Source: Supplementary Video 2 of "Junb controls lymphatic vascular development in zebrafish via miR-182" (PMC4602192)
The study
The authors reduce Junb in zebrafish embryos, using morpholinos or CRISPR/Cas9, and examine blood and lymphatic vessel development in the trunk. Zebrafish have two Junb genes, junba and junbb, which are targeted singly or together.

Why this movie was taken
It is one of four recordings of the heart region (control morpholino, junba, junbb, or both), made to check the heart in the embryos used for the vessel analysis. This one shows a living embryo at 48 hours post fertilization, injected at the one- or two-cell stage with junba-MO1, a morpholino that blocks translation of junba (2 ng in the related experiments). The vessel experiments used the Tg(fli1:EGFP)y1 reporter line; the line is not stated for this movie. The view is a single transmitted-light panel with no fluorescence shown and no printed labels. Frame interval, playback speed and scale are not given; the file has 265 frames, of which about 161 are distinct.

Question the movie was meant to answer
What do the heart and its beating look like in an embryo injected with the junba morpholino?

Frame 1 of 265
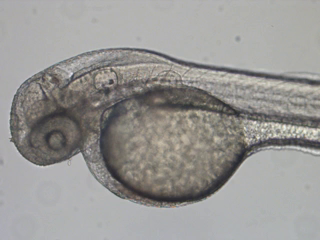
The embryo's heart at this stage is a looped tube lying under the head, against the front of the yolk. In zebrafish at 48 hours, blood returns across the yolk surface through the common cardinal veins, enters the sinus venosus and atrium, and passes through the atrioventricular canal into the ventricle, which ejects it to the head and trunk. Pacemaker cells at the inflow start each beat (PMC3473062), and contraction passes from atrium to ventricle.

The morpholino blocks translation of junba, one of two Junb genes. Because weak flow or oedema can itself disturb vessel growth, the authors need to know whether this heart pumps before attributing trunk vessel defects to Junb loss.

The embryo looks well patterned, with a lensed eye, an ear vesicle with otoliths and a straight anterior trunk. One heart chamber can be made out: its rounded lower wall bulges into the crescent between head and yolk, just behind and below the eye. From its place next to the head it is probably the ventricle, well filled; the granular tissue below it, along the yolk, is probably atrium and inflow. The pericardial region is not ballooned, which argues against severe heart failure. The eye is pale for this age, most simply from a pigment blocker. A single frame cannot show rate, rhythm or flow.

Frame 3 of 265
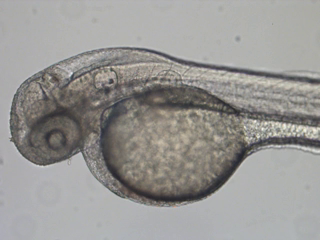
The ventricle is starting to contract. The chamber behind and below the eye is full at the start, with its rounded lower wall bulging toward the yolk; by the end that wall has drawn up toward the head and blurred, as expected of myocardium shortening between two exposures. I call it the ventricle because it sits nearest the head, although no marker identifies it. The granular material in the band along the underside of the yolk, probably red cells on the venous return route, shifts toward the heart over the same frames.

The whole embryo also moves: the trunk and yolk rise, the head less so. That cannot explain the chamber's change, since its lower wall shifts relative to the eye and yolk edge beside it. The muscle blocks do not visibly shorten, so passive rocking is likelier than a swimming twitch. The pericardial space stays narrow. This is a fraction of one beat, so rhythm and output remain open.

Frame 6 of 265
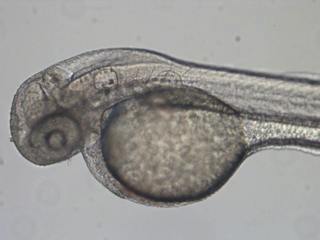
The ventricle finishes emptying. Its rounded lower wall, already drawn up toward the head, is no longer distinct by the end and the chamber is at its smallest, while the tissue below it along the yolk has become darker and coarsely granular. That is what an atrium and inflow refilling with red cells would look like while the ventricle is in systole, though no single cell can be followed inside it.

The trunk and yolk settle back as a unit, reversing their rise, with the eye moving less and the muscle blocks keeping their spacing, so a swimming contraction remains unlikely. A faint reddish tinge along the lower front of the yolk is probably haemoglobin-bearing red cells, on the route where blood returns to the heart at this age. The pericardial space has not widened. The heart of this junba morphant therefore contracts, but one contraction does not give a rhythm.

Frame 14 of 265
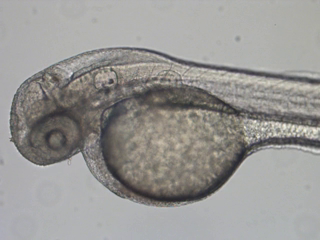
The heart completes most of a beat. The ventricle is small at the start, blurs as it refills around frame 9, is full at frame 11 with its rounded lower wall clear, and is contracting again at the end. Just before it fills, the tissue below it along the yolk turns paler and smoother, probably because the atrium is emptying its red cells upward; that order, inflow side first and then ventricle, is the normal one.

Along the underside of the yolk the granular band, probably red cells, halts while the lower tissue pales and then advances toward the heart again as the ventricle contracts. That fits venous return that stalls against a contracting atrium and resumes as it relaxes.

The trunk rises again relative to the head, with no bend and no shortening of its muscle blocks, so this is rocking and not swimming. The pericardial space remains narrow. With the frame interval unknown, the beat can be placed in frames but not in seconds.

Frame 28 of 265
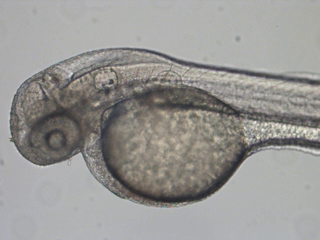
The heart beats once more, at the same pace as before. The ventricle shrinks to its smallest near frame 17, refills to a clear rounded outline at frame 22, and has contracted again by frame 28, when the tissue below it is dark and coarsely granular. Fillings at frames 11 and 22, matching the full chamber in the first frame, suggest a steady interval of about 11 frames.

The embryo has red cells in the blood space over the yolk, and they are moving. The granular band along the underside of the yolk advances toward the heart while the ventricle contracts, then pauses, so venous return is pulsed by the beat. The brightest flecks on the outer margin carry coloured fringes, so their coming and going is not a reliable sign of filling; the movement of the grains themselves is.

The trunk and yolk extension settle without change in muscle-block spacing, so there is no swimming contraction. The pericardial space remains narrow, so no oedema is developing.

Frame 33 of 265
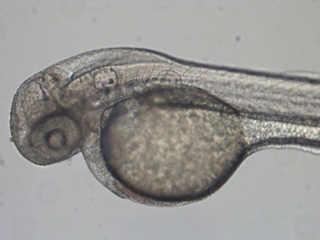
The ventricle goes from empty to nearly full. At the start it is contracted, with dark granular tissue below it; around frame 31 its outline is blurred, as in fast movement, and by the end it has widened while the tissue below has turned pale. Blood is most likely passing from the atrium, lower along the yolk, into the ventricle nearer the head.

The front of the yolk edges slightly toward the heart at the end, while the eye stays in place. The timing fits the atrium emptying: as it loses volume inside the narrow pericardial cavity, the yolk wall behind it can move forward. The displacement is small, so from this stretch alone the link is only probable.

The grains along the underside of the yolk, probably red cells, nearly stop during this phase, as expected when a contracting atrium briefly blocks inflow. The muscle blocks keep their spacing, the yolk extension keeps its outline, and the pericardial space remains narrow.

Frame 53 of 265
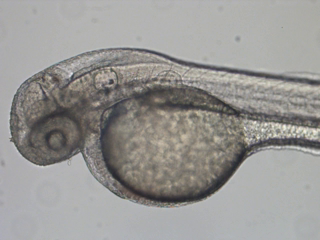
The heart beats nearly twice. The ventricle is full at frames 33–34, contracted near 39, full again at 44, and contracted near 51; by the end it is still small and about to refill. The interval between fillings, about 11 frames, is the same as before, so the rhythm is regular so far. Each time, the tissue below it along the yolk is dark and granular while the ventricle is small, and pale just before the ventricle fills, as expected of an atrium filling and emptying in turn.

The grains along the underside of the yolk, probably red cells, advance toward the heart with each ventricular contraction and pause or slip back a little in between. They move only a short step per beat, about 2% of the yolk's length, so this margin of the venous route is slow; faster cells could escape notice at this frame rate.

The trunk and the underside of the yolk settle without any change in muscle blocks. The pericardial space has not widened.

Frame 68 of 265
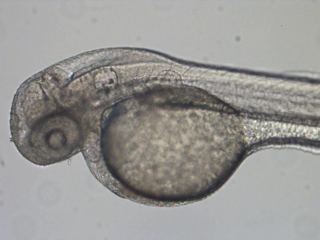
The ventricle fills, contracts and fills again. It is small and blurred at the start, full near frame 56, smallest near 63, and full at the end, when its rounded lower wall stands out below and behind the eye. Around frame 66, just before that filling, the outline is blurred and the tissue below is pale, which again puts emptying of the probable atrium ahead of ventricular filling. In its fuller state the lower wall lies about a tenth of the eye's width farther from the head than when contracted, a clear change for a chamber this size, although volume and output cannot be worked out from one side view.

Red cells along the underside of the yolk keep advancing toward the heart in steps, one per beat. The trunk and yolk rise while the eye moves little, and the muscle blocks keep their spacing, so this is rocking and not a twitch. The pericardial space stays narrow.

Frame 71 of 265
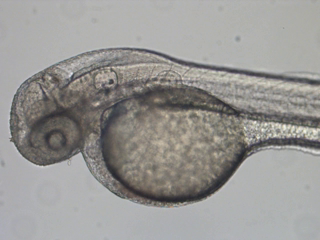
The ventricle contracts. Its rounded lower wall, well away from the head at the start, has drawn up by the end and encloses a smaller outline, while the tissue below it along the yolk is becoming darker and more granular. This is early to mid systole: the ventricle is ejecting toward the head as the atrium below it, probably, begins to take in blood again.

The red cells along the underside of the yolk move toward the heart over these frames, as they have at each earlier contraction, which fits a relaxing atrium drawing in or admitting venous blood.

The trunk and yolk extension settle, undoing their last rise, while the eye moves less. The muscle blocks keep their spacing. The trunk's rise and settling have not kept step with the beat, so passive rocking is likelier than heartbeat recoil. The pericardial space stays narrow; three frames show one contraction and not a rate.

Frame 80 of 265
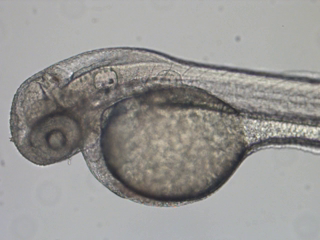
The ventricle finishes one contraction and refills. It is smallest around frames 73–75, blurs near 76 as it widens, is full at 78 with a clear rounded lower wall, and is only just starting to draw in by the end. The tissue below it along the yolk is coarsely granular while the ventricle is small and turns pale near frame 76, so the probable atrium again empties just before the ventricle fills. This filling follows the last by about 11 frames, which keeps the rhythm regular.

Red cells along the underside of the yolk pause during atrial emptying and then advance again toward the heart.

The trunk and yolk extension rise by about as much as in earlier intervals, without bending or muscle-block shortening, so the embryo is rocking and not twitching. The pericardial space stays narrow, giving no sign of oedema after junba knockdown.

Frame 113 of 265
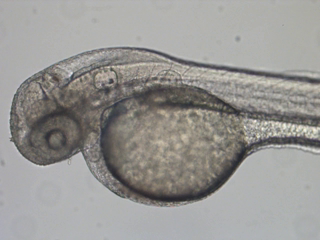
The heart beats three times at an even pace. The ventricle is full near frames 90, 100–102 and 112, and contracted near 83–85, 97 and 107, so fillings stay about 11 frames apart. At each filling the rounded lower wall stands out behind and below the eye; at each contraction it draws up toward the head and is lost among dark, granular tissue. Around frames 88 and 110 that tissue is pale and smooth just before the ventricle fills, which fits an atrium emptying ahead of it, one atrial emptying to each ventricular filling. No missed beat or extra beat is seen.

The eye, ear and yolk edge barely move by comparison, so whole-body rocking cannot explain the change. Red cells along the underside of the yolk advance toward the heart in three matching steps, with short halts between, so blood is returning and not pooled.

The pericardial space stays narrow, so junba knockdown has not visibly caused oedema here. Output cannot be measured from this view.

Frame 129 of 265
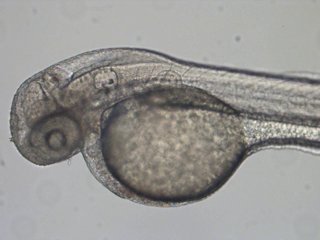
The ventricle contracts, refills and contracts again. Its rounded lower wall is clear at the start, has gone by frame 118, returns sharply at 123 and has drawn up again by the end. The tissue below it is dark and coarsely granular at frames 118 and 129, when the ventricle is small, and pale near 122, just before it fills. The two chambers thus work in alternation: the probable atrium takes in red cells while the ventricle ejects, then passes them on. The filling at 123 comes about 11 frames after the last, so the rhythm holds.

The red cells along the underside of the yolk move toward the heart during each ventricular contraction and halt as the lower tissue pales. Venous blood therefore waits while the atrium contracts and moves on as it refills.

The trunk settles without muscle-block shortening, and the pericardial space stays narrow.

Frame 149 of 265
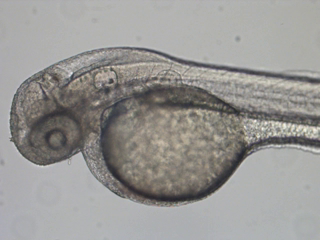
The heart keeps beating without a break. The ventricle is contracted at the start, full near frame 135 with a clear rounded lower wall, contracted near 140, full again at 145–147, and drawing in by the end. The spacing is again about 11 frames, so this stretch holds no pause.

The tissue below the ventricle alternates as before, granular while the ventricle is small and paler just before it fills. Red cells along the underside of the yolk go on stepping toward the heart with each beat.

The trunk and yolk extension rise; the muscle blocks keep their spacing and the head moves less, which again favours passive rocking over a twitch. In zebrafish, the dorsal aorta and cardinal vein run along the lower trunk, above the yolk extension, and would carry what the ventricle ejects. No stream of blood cells can be made out there, probably because of resolution, so outflow is inferred and return flow is seen. The pericardial space stays narrow.

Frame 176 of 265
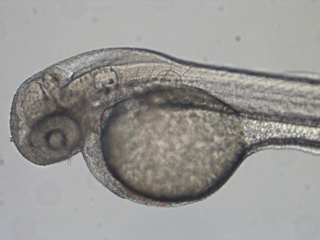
The heart beats about two and a half times. The ventricle is contracted near frame 152, full at 157, contracted near 164, full at 169, and contracted again near 174 and at the end. The rounded lower wall is clear at 157 and 169 and drawn up or lost in between, and the interval between fillings is still about 11–12 frames. The fine grain of the tissue below coarsens with each ventricular contraction, probably as red cells fill the atrium.

Red cells along the underside of the yolk continue to advance toward the heart one step per beat, at much the same pace as earlier, so venous return is neither failing nor speeding up.

The trunk and yolk extension settle, reversing their last rise, while the muscle blocks keep their spacing, so passive rocking remains likelier than a twitch. The pericardial space is still narrow, so blood is not visibly backing up into oedema after junba knockdown. Output remains unmeasured.

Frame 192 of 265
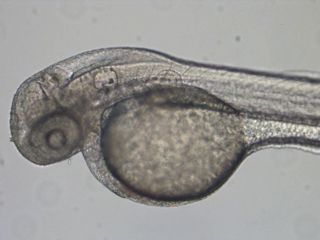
The ventricle fills, empties and fills again. It is small at the start, full around frames 179–181, smallest near 186, and full again near 191, with its wall still well away from the head at the end. The outline is widest in filling and draws up in contraction, so the rounded border marks the relaxed, filled ventricle. Near frame 189 its outline is blurred and the tissue below is pale, the phase that has come just before each filling and that probably marks atrial contraction.

The two fillings are about 11–12 frames apart, in line with the earlier ones. Red cells along the underside of the yolk move toward the heart between those pale phases.

The trunk and yolk extension rise, with the eye moving less and the muscle blocks keeping their spacing, so skeletal muscle is not driving the change. The pericardial space stays narrow, so there is still no sign of fluid building up around the heart.

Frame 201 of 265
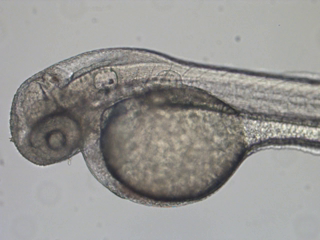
The ventricle contracts and starts to refill. Its lower wall is well out at the start, draws up through frames 194–196, and the chamber is smallest near 198. By the end the outline is blurred and the tissue below is pale, so the probable atrium is emptying into a ventricle that has not yet reached full size.

The front of the yolk edges toward the heart at the end, with the eye nearly still. It does so at the moment when the atrium would be losing volume, which is when it has moved forward in earlier beats too, so a chamber emptying inside the narrow pericardial cavity probably lets the yolk wall follow. The trunk also settles over this stretch, but straight down and not toward the head, so rocking explains the forward shift less well.

Red cells along the underside of the yolk advance during the contraction and halt by the end. The muscle blocks keep their spacing, and the pericardial space stays narrow.

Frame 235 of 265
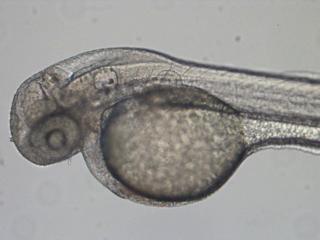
The heart beats three times. The ventricle is full at frames 203, 214 and 225, with its rounded lower wall clear, and contracted near 208, 219 and 231; at the end it is refilling, with a blurred outline and pale tissue below. The fillings are 11 frames apart, so the rhythm remains even and no beat is dropped.

The reddish tinge along the lower front of the yolk persists throughout, which fits red cells lying on the venous route to the atrium. The granular band along the yolk's underside goes on stepping toward the heart with each beat. The brightest flecks on its outer margin sit beside fringes of complementary colour, so their flicker is partly optical, but the grains inside the band keep their pattern as they move and are probably cells.

The pericardial space stays narrow and the trunk does not bend. Junba knockdown therefore still shows no visible oedema, and output remains unmeasured.

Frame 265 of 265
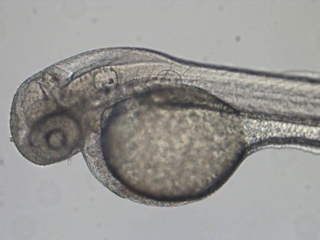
The heart beats to the end of the recording. The ventricle is full near frames 236, 248 and 258–260 and contracted near 241, 253 and in the last frames. The red cells along the underside of the yolk keep stepping toward the heart, and the front of the yolk ends slightly farther back, in the phase when the probable atrium is refilling.

Taken together, the movie shows 24 fillings of the ventricle, spaced about 11.3 frames apart with beat-to-beat variation of only about 3%, so the rhythm is regular. Emptying of the inflow side comes before every ventricular filling, one to one, which argues against a conduction block between the chambers. Blood returns over the yolk in pulses locked to the beat.

The embryo is well patterned, with a narrow pericardial space and no visible oedema, so junba knockdown has not stopped the heart or its venous return. Frame time is not given, so the rate in beats per minute and the output cannot be stated from this movie alone.

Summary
At 48 hours, the zebrafish heart is a looped tube between head and yolk. Pacemaker cells at its inflow start contractions that pass from atrium to ventricle, and blood returns over the yolk surface.

In this junba morphant, the heart beats steadily throughout. A rounded chamber next to the head, probably the ventricle, fills 24 times, from frames 1, 11 and 22 to 236, 248 and 258. The fillings are about 11.3 frames apart and vary by only about 3%. Just before each one, the granular tissue lower along the yolk, probably the atrium, turns pale as if emptying; it darkens again while the ventricle contracts.

Red cells along the underside of the yolk advance toward the heart as the ventricle contracts, then halt or slip back slightly as the atrium empties. The front of the yolk shifts a little with the same rhythm. The trunk rocks up and down out of step with the beat, without twitching. From frame 1 to 265 the pericardial space stays narrow and body form does not change.

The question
The movie answers the question well for rhythm and less well for strength. The heart lies in its expected place and beats regularly, with one inflow emptying to each ventricular filling, no dropped beats, pulsed venous return and no obvious pericardial oedema.

The control recording, which has the same proportion of repeated frames, shows an equally regular beat every 11.9 frames. The interval is 12.5 frames for junbb and 10.7 for both morpholinos. If all were filmed at the same speed, the junba heart runs about 6% faster than this control, a small difference for single embryos. Played in real time at 25 or 30 frames per second, it would beat at about 133 or 160 per minute; another study gives 137 ± 8 at 48 hours (PMC13262856). The true frame time is not stated.

The chamber names rest on position and order of beating, not markers. Stroke volume, output and looping remain undetermined. Nothing here shows heart failure after junba knockdown, though one embryo can't speak for the group, and the movie does not show that the knockdown worked.

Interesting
First, the red cells under the yolk move only about 2% of the yolk's length per beat. This could be the slow margin of a wide vein, or sluggish return. I favour the margin, because the cells speed up nearer the heart, but confidence is moderate since fast cells would be missed. High-speed imaging of gata1:dsRed red cells, with controls, would test this.

Second, the eye is pale for 48 hours, but so are the control embryo's eyes. A pigment blocker used for all groups is therefore the likeliest cause, and pallor is not evidence of delay after junba knockdown. The rearing conditions would settle it.

Third, the front of the yolk moves toward the heart as the inflow tissue pales and back as it refills. The atrium's changing volume inside a closed pericardial cavity probably drives this. The displacement is tiny, but its lock to the beat makes me fairly confident of a cardiac cause. Comparing yolk-edge motion with atrial diameter, with and without a reversible block of contraction, would test the link.

